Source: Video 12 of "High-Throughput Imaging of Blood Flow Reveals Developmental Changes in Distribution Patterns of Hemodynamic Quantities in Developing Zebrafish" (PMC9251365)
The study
The authors film fluorescent red blood cells in living, anaesthetised zebrafish from 2 to 6 days post-fertilization (dpf). From the movies they estimate flow speed, vessel diameter, hematocrit (the red blood cell fraction of blood), viscosity and wall shear stress in trunk vessels.

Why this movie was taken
It belongs to a validation set of seven 2 dpf fish carrying two transgenes, Tg(gata1:dsRed), which labels red blood cells (red), and Tg(kdrl:EGFP), which labels endothelial cells lining the vessels (green). Some fish received a control morpholino; others received 1 nl of 0.1 mM gata1 morpholino, used to obtain fish with differing hematocrit. This is gata1 morpholino fish M5. Single merged view of the mid-trunk to tail region at 80x on a fluorescent stereomicroscope. Recorded at 100 frames per second for 2000 frames and played at 100 fps; this copy has fewer frames. A small date and clock stamp is at upper left. No scale bar.

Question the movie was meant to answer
How many red blood cells circulate in the trunk and tail vessels of this fish, and where and how do they move?

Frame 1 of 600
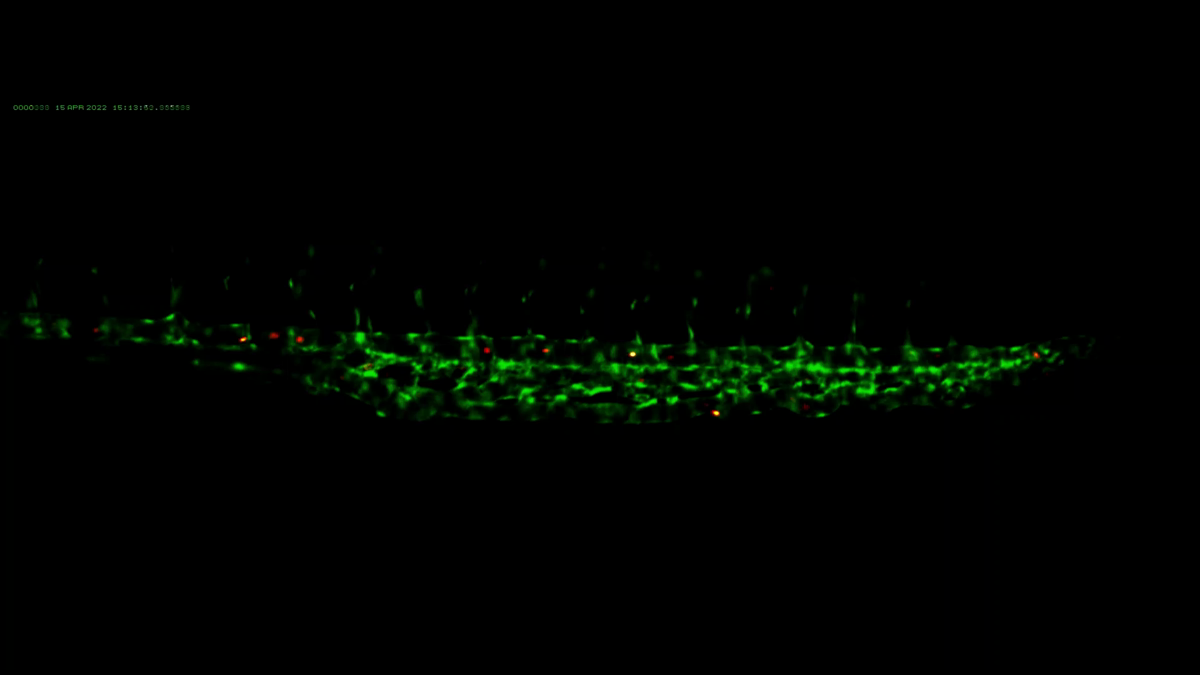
This is the circulation of a 2 dpf zebrafish tail, a closed loop lined by kdrl:EGFP endothelium. The heart drives blood tailward through the dorsal aorta, which continues as the caudal artery. Blood then turns back near the tail tip and returns through the caudal vein plexus, while intersegmental vessels branch dorsally between somites. At this age the red cells are primitive erythrocytes, normally numerous enough to crowd these vessels, and their fraction of the blood largely sets its viscosity. Gata1 drives erythroid differentiation, so its knockdown should leave the plumbing in place but thin the blood. The movie tests how far that has gone in this fish, and where the remaining cells travel.

The vascular bed looks well formed: endothelium outlines a continuous arterial lumen above a honeycombed venous plexus, with patchily visible intersegmental sprouts at regular intervals. Only about a dozen gata1:dsRed cells stand out, mostly singly along the artery, with a few in the plexus and one near the tail tip; the close-up shows a single faint cell in an otherwise dark arterial lumen. This fits severe anaemia, although Gata1 loss might also dim the reporter and hide some cells. One frame cannot show which cells are moving.

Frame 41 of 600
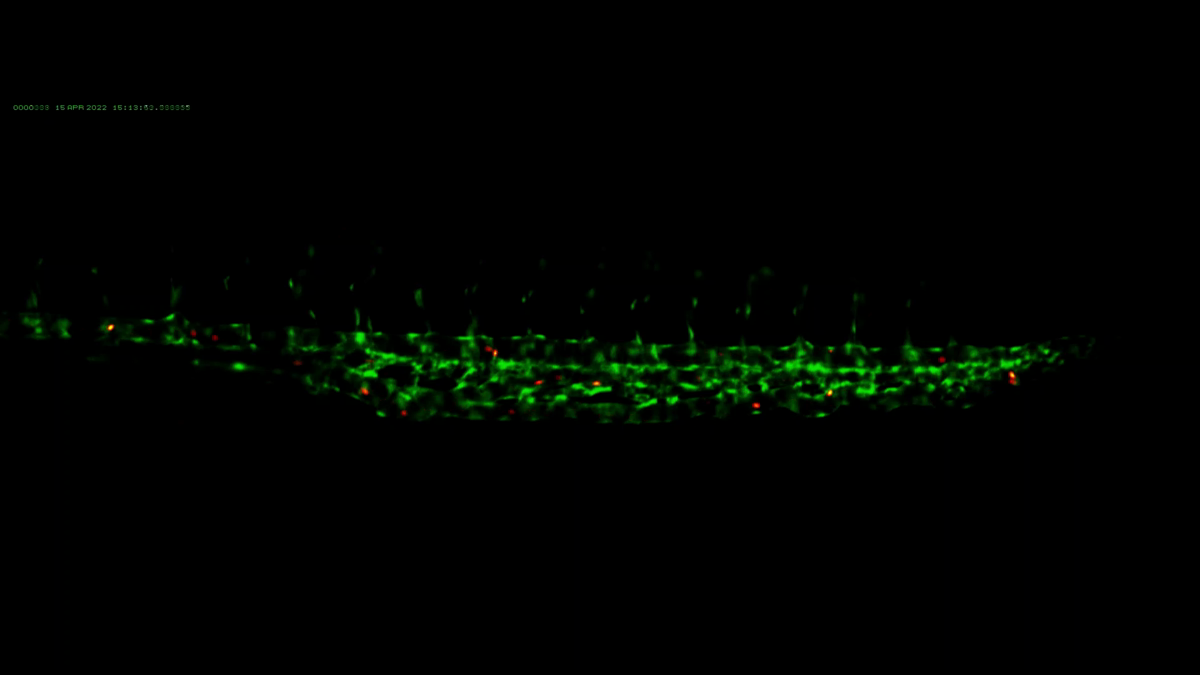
The surviving erythrocytes are circulating freely, with one apparent exception. Over roughly 1.3 s, if the 20 s recording is evenly sampled, the early arterial group gives way to cells near the tail end and then to cells spread through the caudal plexus. This order fits tailward arterial flow followed by venous return, though individual cells cannot be followed with certainty across these steps. Near the tail, dsRed cells appear in the arterial lumen and then also in the plexus channels below it. By now plexus cells outnumber arterial ones, while a new pair has entered the trunk artery and moved tailward.

The exception is a dim dsRed signal near the headward end of the plexus, which stays within about a cell's width and rocks back and forth there. It is probably an erythrocyte held in a side pocket or small branch, and it does not stop other cells passing. The endothelium holds its pattern. The count remains about 10 to 20 at any moment, so the arterial bias in the first frame was a passing distribution. None is evident in the intersegmental vessels, perhaps because few are perfused or so few cells are available to enter them.

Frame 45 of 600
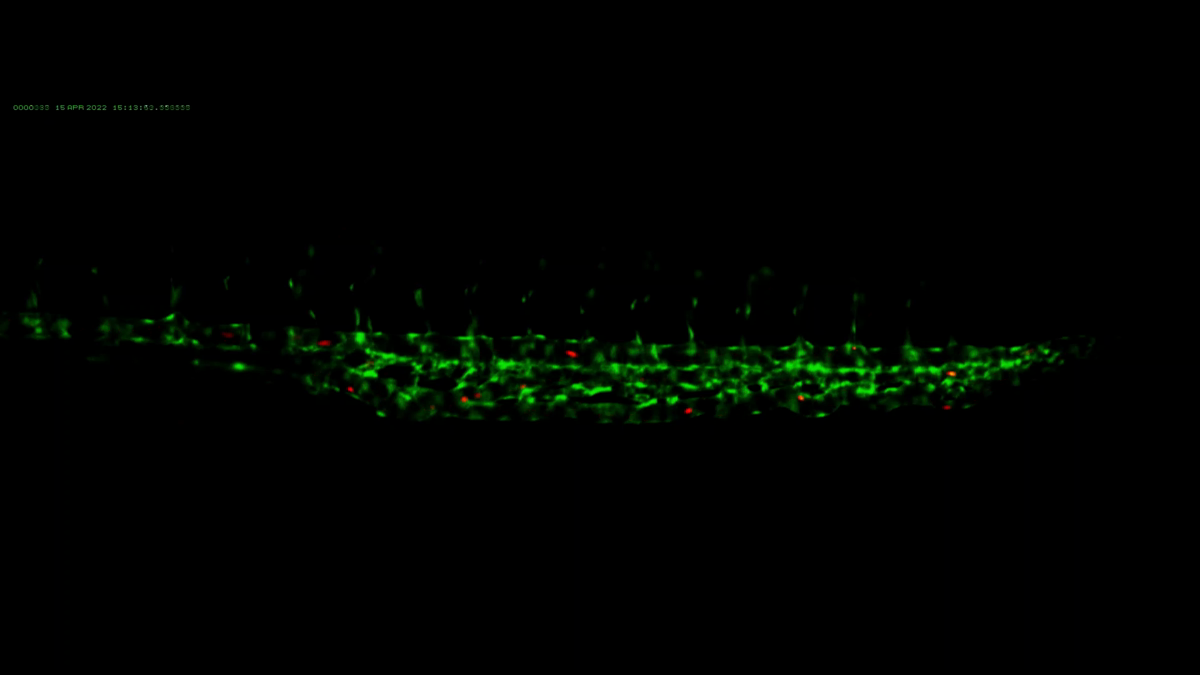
The heart's next beat reaches the tail here, and the few surviving erythrocytes act as flow tracers for it. The close-set pair in the caudal artery first creeps tailward in small steps, then jumps roughly three times farther in the last step and looks stretched, probably by motion blur. The pair upstream in the trunk artery also surges, so this is probably the change from diastole to systole, spreading along the artery within about 0.13 s.

Cells in the plexus instead move headward throughout, slowing midway and then regaining speed, without a matching surge. That contrast argues against a simple sampling gap and suggests that the compliant, branched bed damps and delays the pulse.

These tracks now directly confirm the arterial and venous directions inferred earlier. One faint dsRed signal creeps along the artery's dorsal edge to an intersegmental base. It could be entering that vessel, but no ascent is visible.

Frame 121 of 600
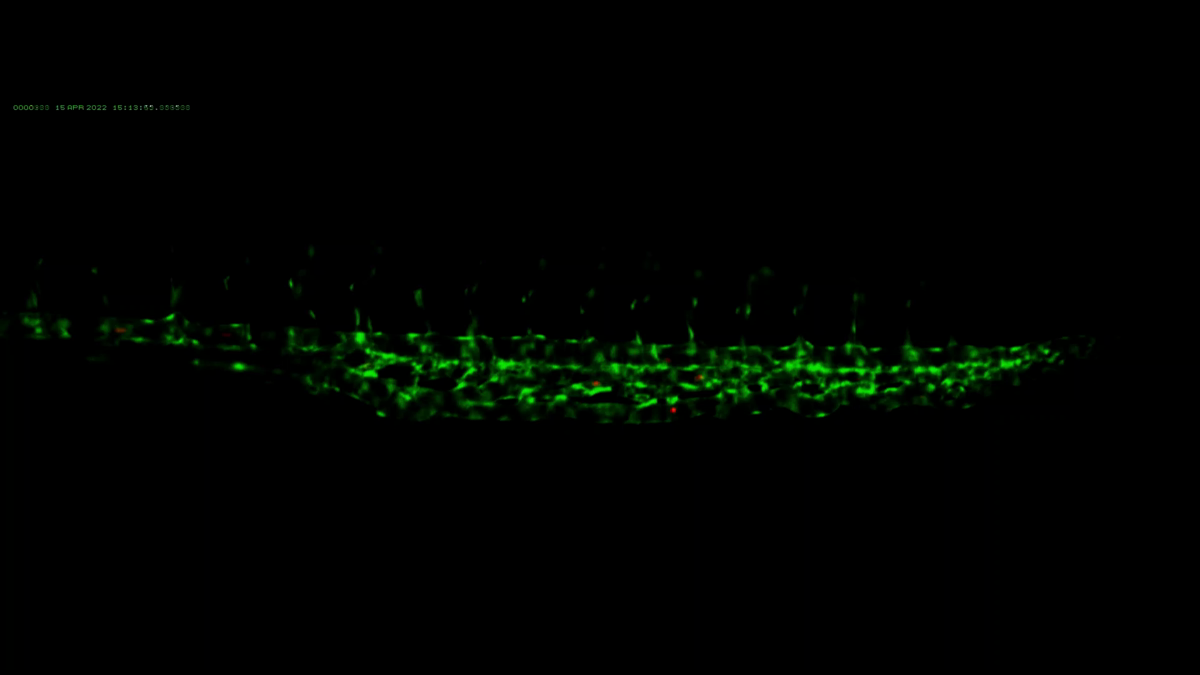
The few surviving erythrocytes travel in loose, uneven groups, and over these roughly 2.5 s one such group drains from the tail with little behind it. Early on, dsRed cells, including a close cluster, occupy the distal caudal artery; cells then appear mainly near the tail tip and in the plexus. Visible cells fall to only two or three shortly before the end and number about five at the end. Two are faint cells in the trunk artery, probably the start of the next arrivals.

This corrects my earlier count of 10 to 20 at any moment: visible numbers can fall to a handful. Cells probably leave through the caudal vein faster than the heart returns them, a chance gap that normally crowded blood would hide. Dim or out-of-focus cells could exaggerate it. Hematocrit in this fish therefore needs averaging over many seconds.

The signal at the intersegmental base does not ascend. It passes the base and keeps creeping along the dorsal wall for about 0.3 s, barely responding while the systolic surge carries midstream cells several times faster, then probably joins quicker flow at the next beat. That is what a cell in slow near-wall flow would do. The kdrl:EGFP endothelium is unchanged, so vessel remodelling does not explain the emptying.

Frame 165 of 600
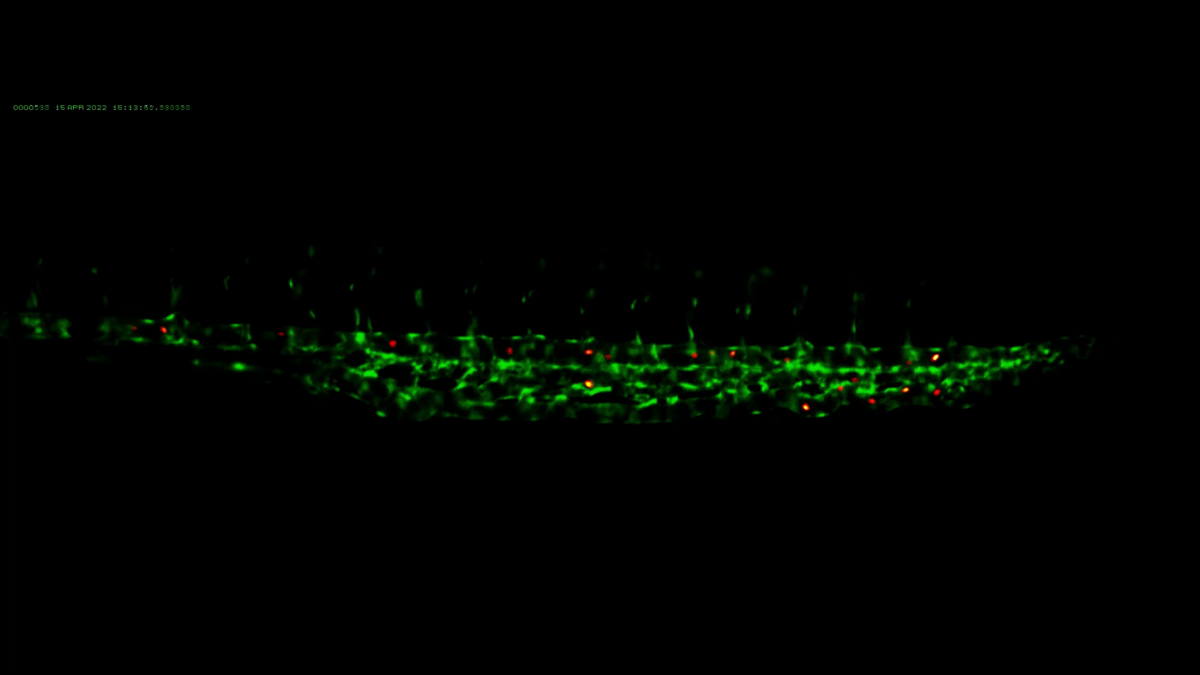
The heart has delivered a new group of erythrocytes, ending the lull. dsRed cells first string out singly along the trunk and caudal artery, then gather near the tail tip, and finally spread into the distal plexus while others still follow in the artery. Visible numbers rise from about five to nearly 20 in roughly 1.5 s. This refilling supports a temporary gap in the cell supply rather than blocked or failing flow. The dim cell that had been rocking at the headward end of the plexus fades midway, perhaps because it is released.

Midway, arterial cells look stretched along the vessel together, yet they are rounder before and afterward. That probably reflects systolic motion blur and slower diastolic travel, consistent with the earlier surge.

Meanwhile one erythrocyte uses an intersegmental vessel near the tail, travelling down it rather than up. It appears faintly beside the dorsal longitudinal vessel, moves headward, descends the intersegmental vessel in about 0.3 s and crosses the level of the artery; a dim cell then appears in the dorsal plexus just below, probably the same one. This vessel therefore works as a vein, and blood must have reached the dorsal vessel by another route not seen here.

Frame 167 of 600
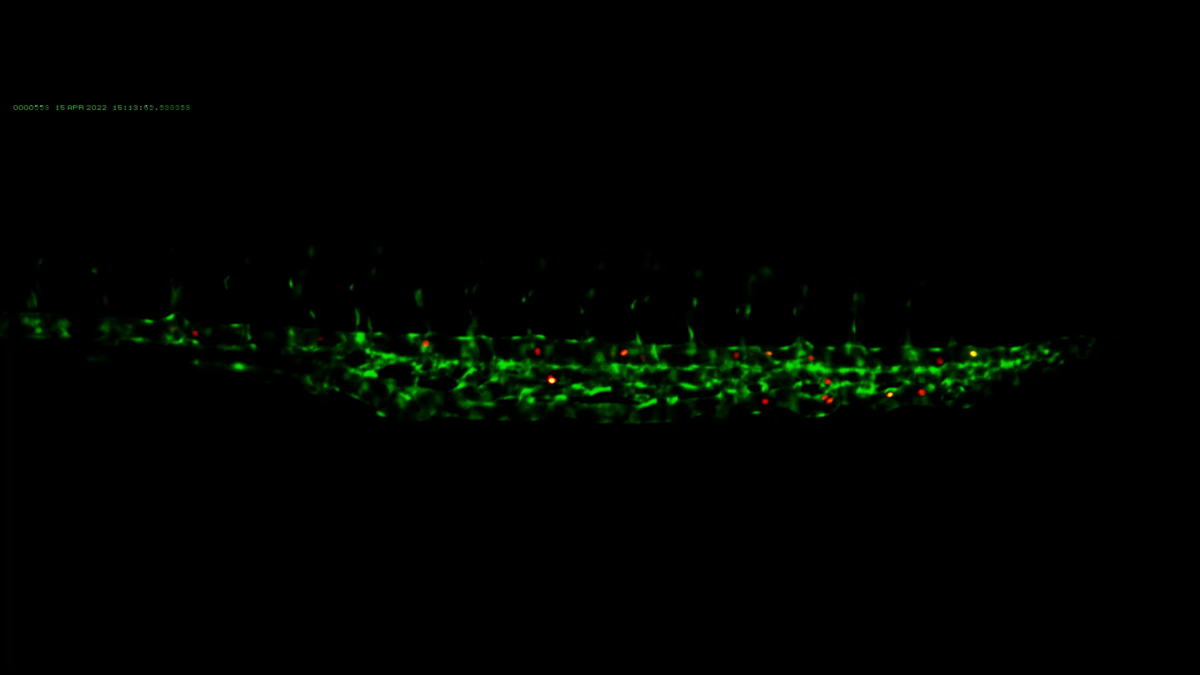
The arterial pulse is running down between beats: erythrocytes along the whole visible artery keep moving tailward, but cover just over half as much distance in the second step as in the first. Part of this is timing, because the first step in this copy spans about a third more time; the remaining fall in speed is about a quarter. Because trunk and distal tail cells slow together, the cause is probably falling driving pressure in late systole or diastole rather than a local obstruction.

In the plexus, the bright mid-tail erythrocyte and several others return headward with shorter second steps too, but the same timing accounts for almost all of that, so venous speed nearly holds while the artery slows. This fits a damped, delayed venous pulse. Two dsRed cells near the tail end creep at less than half the speed of the faster plexus cells, so flow is unevenly shared among venous channels. Nearby, a faster cell closes on one ahead, perhaps where streams merge, so loose groups can form without adhesion.

About 20 cells remain visible, more of them arterial, and none ascends an intersegmental vessel.

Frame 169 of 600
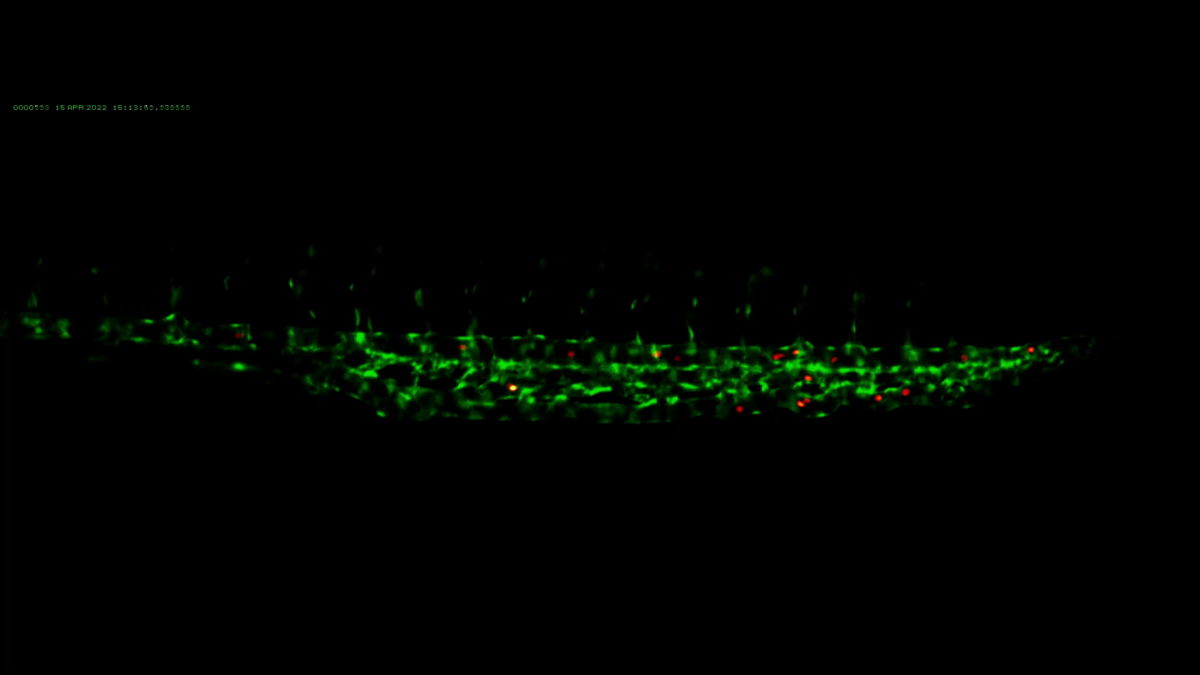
The artery passes through its low-flow point and the next heartbeat arrives, turning the pulse run-down just described back into acceleration. Most arterial erythrocytes first take one small tailward step, then a much longer one: about three times longer in the proximal and middle caudal artery, but only about twice as long for several cells farther back. This gradient suggests a pressure wave that reaches the distal artery later, weakens on the way, or both.

One cell near the tail end already outpaces its neighbours, including a fainter one closer to the ventral wall that covers less than half the distance. Probably it rides the faster midstream or a narrowing lumen. Upstream, one erythrocyte closes on another, so unequal speeds also bunch cells inside the artery.

Plexus erythrocytes keep returning headward with only slight or modest speeding, supporting a damped or delayed venous pulse. Cell number stays near 20, with no intersegmental ascent.

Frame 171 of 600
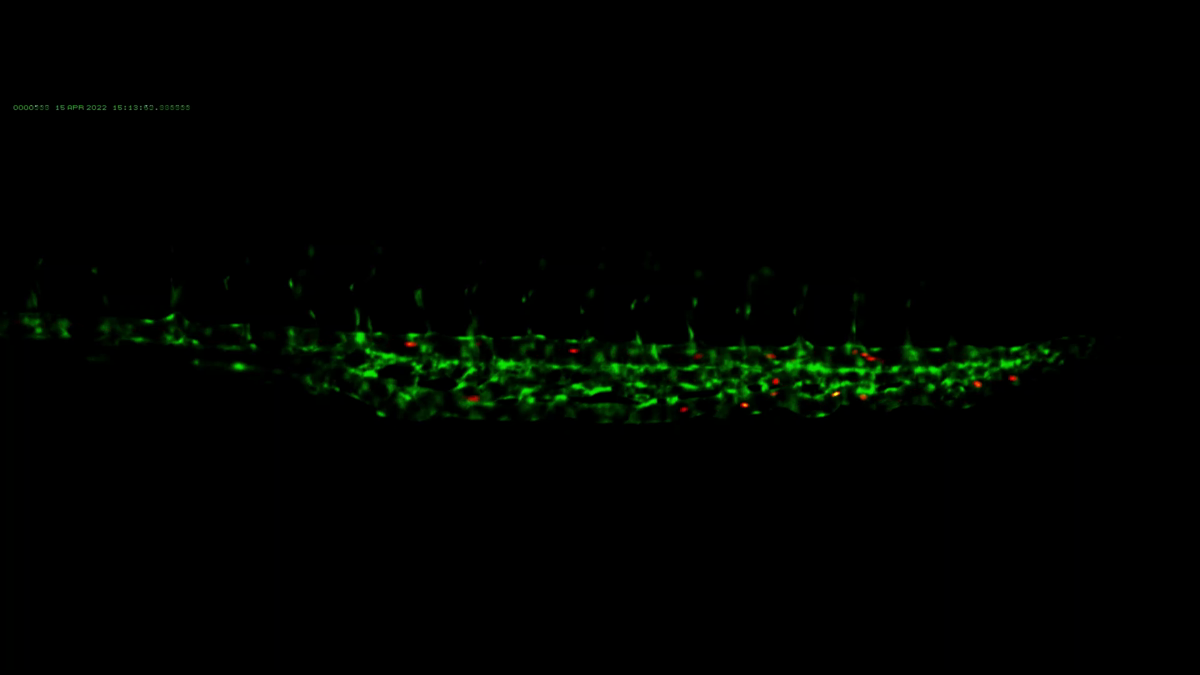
The heartbeat that has just entered the artery now reaches the venous side. Proximal arterial erythrocytes hold a nearly steady fast pace, suggesting peak flow there, while some mid-caudal cells are still gaining speed. Most plexus erythrocytes, including the bright mid-tail cell, lengthen their headward steps by roughly 1.4- to almost 2-fold in the second step. The earlier arterial jump was up to threefold, so this supports a venous pulse that is both delayed and damped, probably by wall compliance and branching.

Arterial cells travel more slowly toward the distal tail, about half the trunk speed, perhaps because plasma drains into side branches. Faster trailing cells there close on a slower one, forming a moving trio that passes an intersegmental base without visible ascent. At the tail end, two erythrocytes probably round the loop into the plexus, showing the arterial-to-venous turn most directly so far. Cell number remains just under 20.

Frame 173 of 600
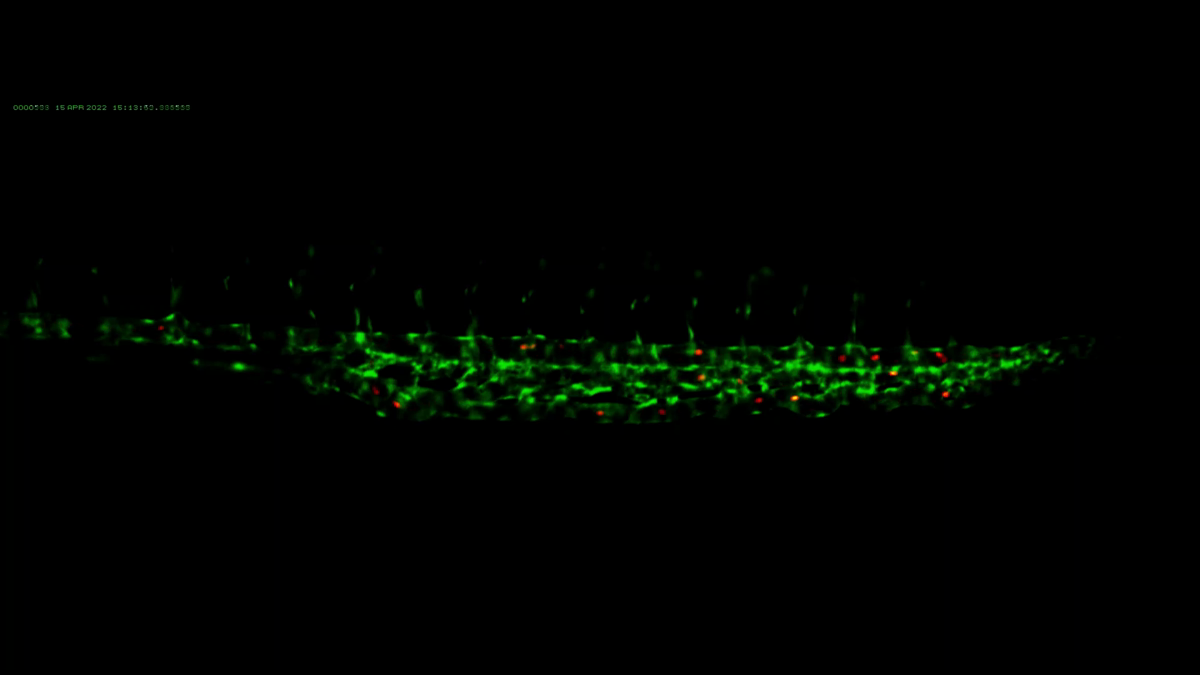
The systolic surge has passed its peak in the proximal and mid-caudal artery but not yet downstream. Mid-caudal erythrocytes cover only about half as much distance in the second step as in the first; allowing for the first step's longer time span in this copy, their speed falls by roughly 30%. Over the same two steps, distal arterial and plexus erythrocytes hold or slightly raise their speed, so the pulse crest is reaching them later, as expected if compliant, branching vessels delay and smooth it. A new erythrocyte entering from the trunk artery still outpaces those in the caudal artery.

The distal arterial cluster spreads out, then two members come close again, which argues against adhesion. A slower member near the dorsal wall passes an intersegmental base without ascending, probably in slower near-wall flow.

In the mid-tail plexus, two successive erythrocytes probably brighten at the same spot along one channel, so a bright signal there is not a lodged cell, and my earlier "bright cell" was not a reliable identity. Near the tail end one erythrocyte almost stalls while a neighbour moves on, consistent with uneven channel flow. About 20 remain visible.

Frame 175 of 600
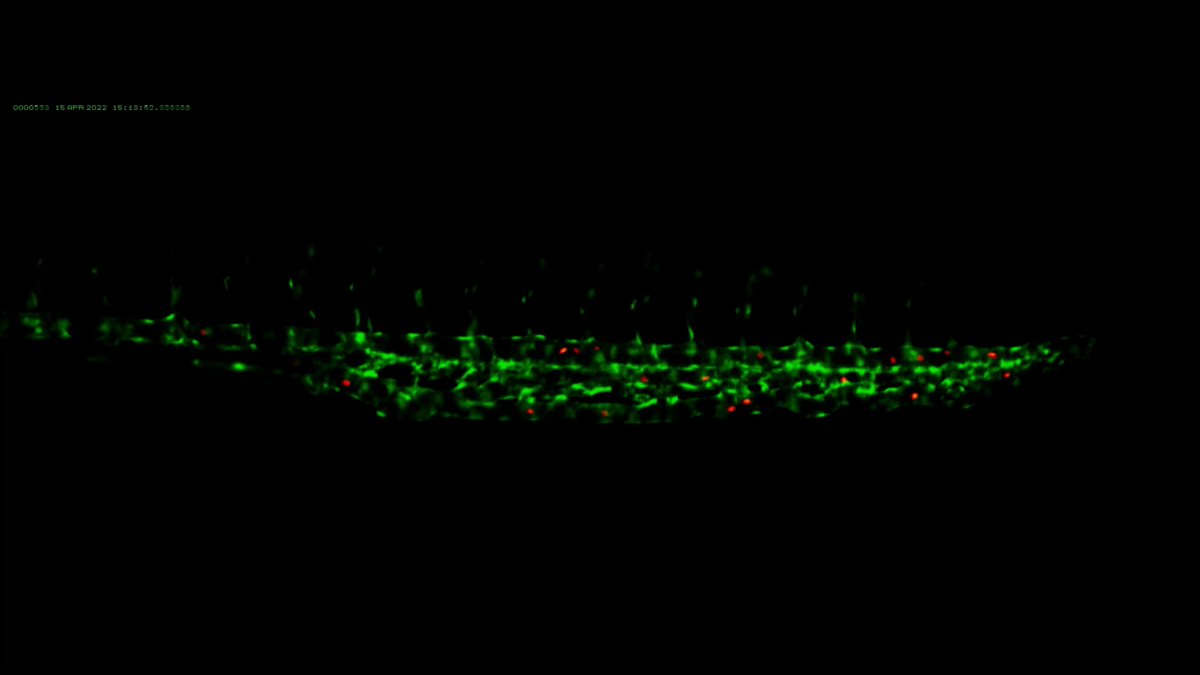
After the post-systolic drop, the arterial flow goes on running down more gently, probably in early diastole, as the stretched arterial wall recoils and keeps blood moving. Erythrocytes from the trunk through most of the caudal artery cover nearly equal tailward steps, but the second step spans about a third more time, so their speed falls by roughly a fifth. Plexus cells slow by about a quarter on the same reckoning, yet several still return headward as fast as or faster than cells in the proximal artery.

The trunk cell is now no faster than most distal arterial cells, so the roughly twofold trunk-to-tail gradient I saw near peak flow depends on beat phase; this favours pulse damping over steady plasma loss into side branches.

Near the tail end, an overlapping arterial pair draws away from a slower erythrocyte near the dorsal wall, which does not enter an intersegmental vessel. Another cell beyond them moves headward into the distal plexus, supporting the arterial-to-venous turn. In the ventral plexus, one erythrocyte slows while the next closes in, again bunching cells through uneven flow. About 20 remain visible.

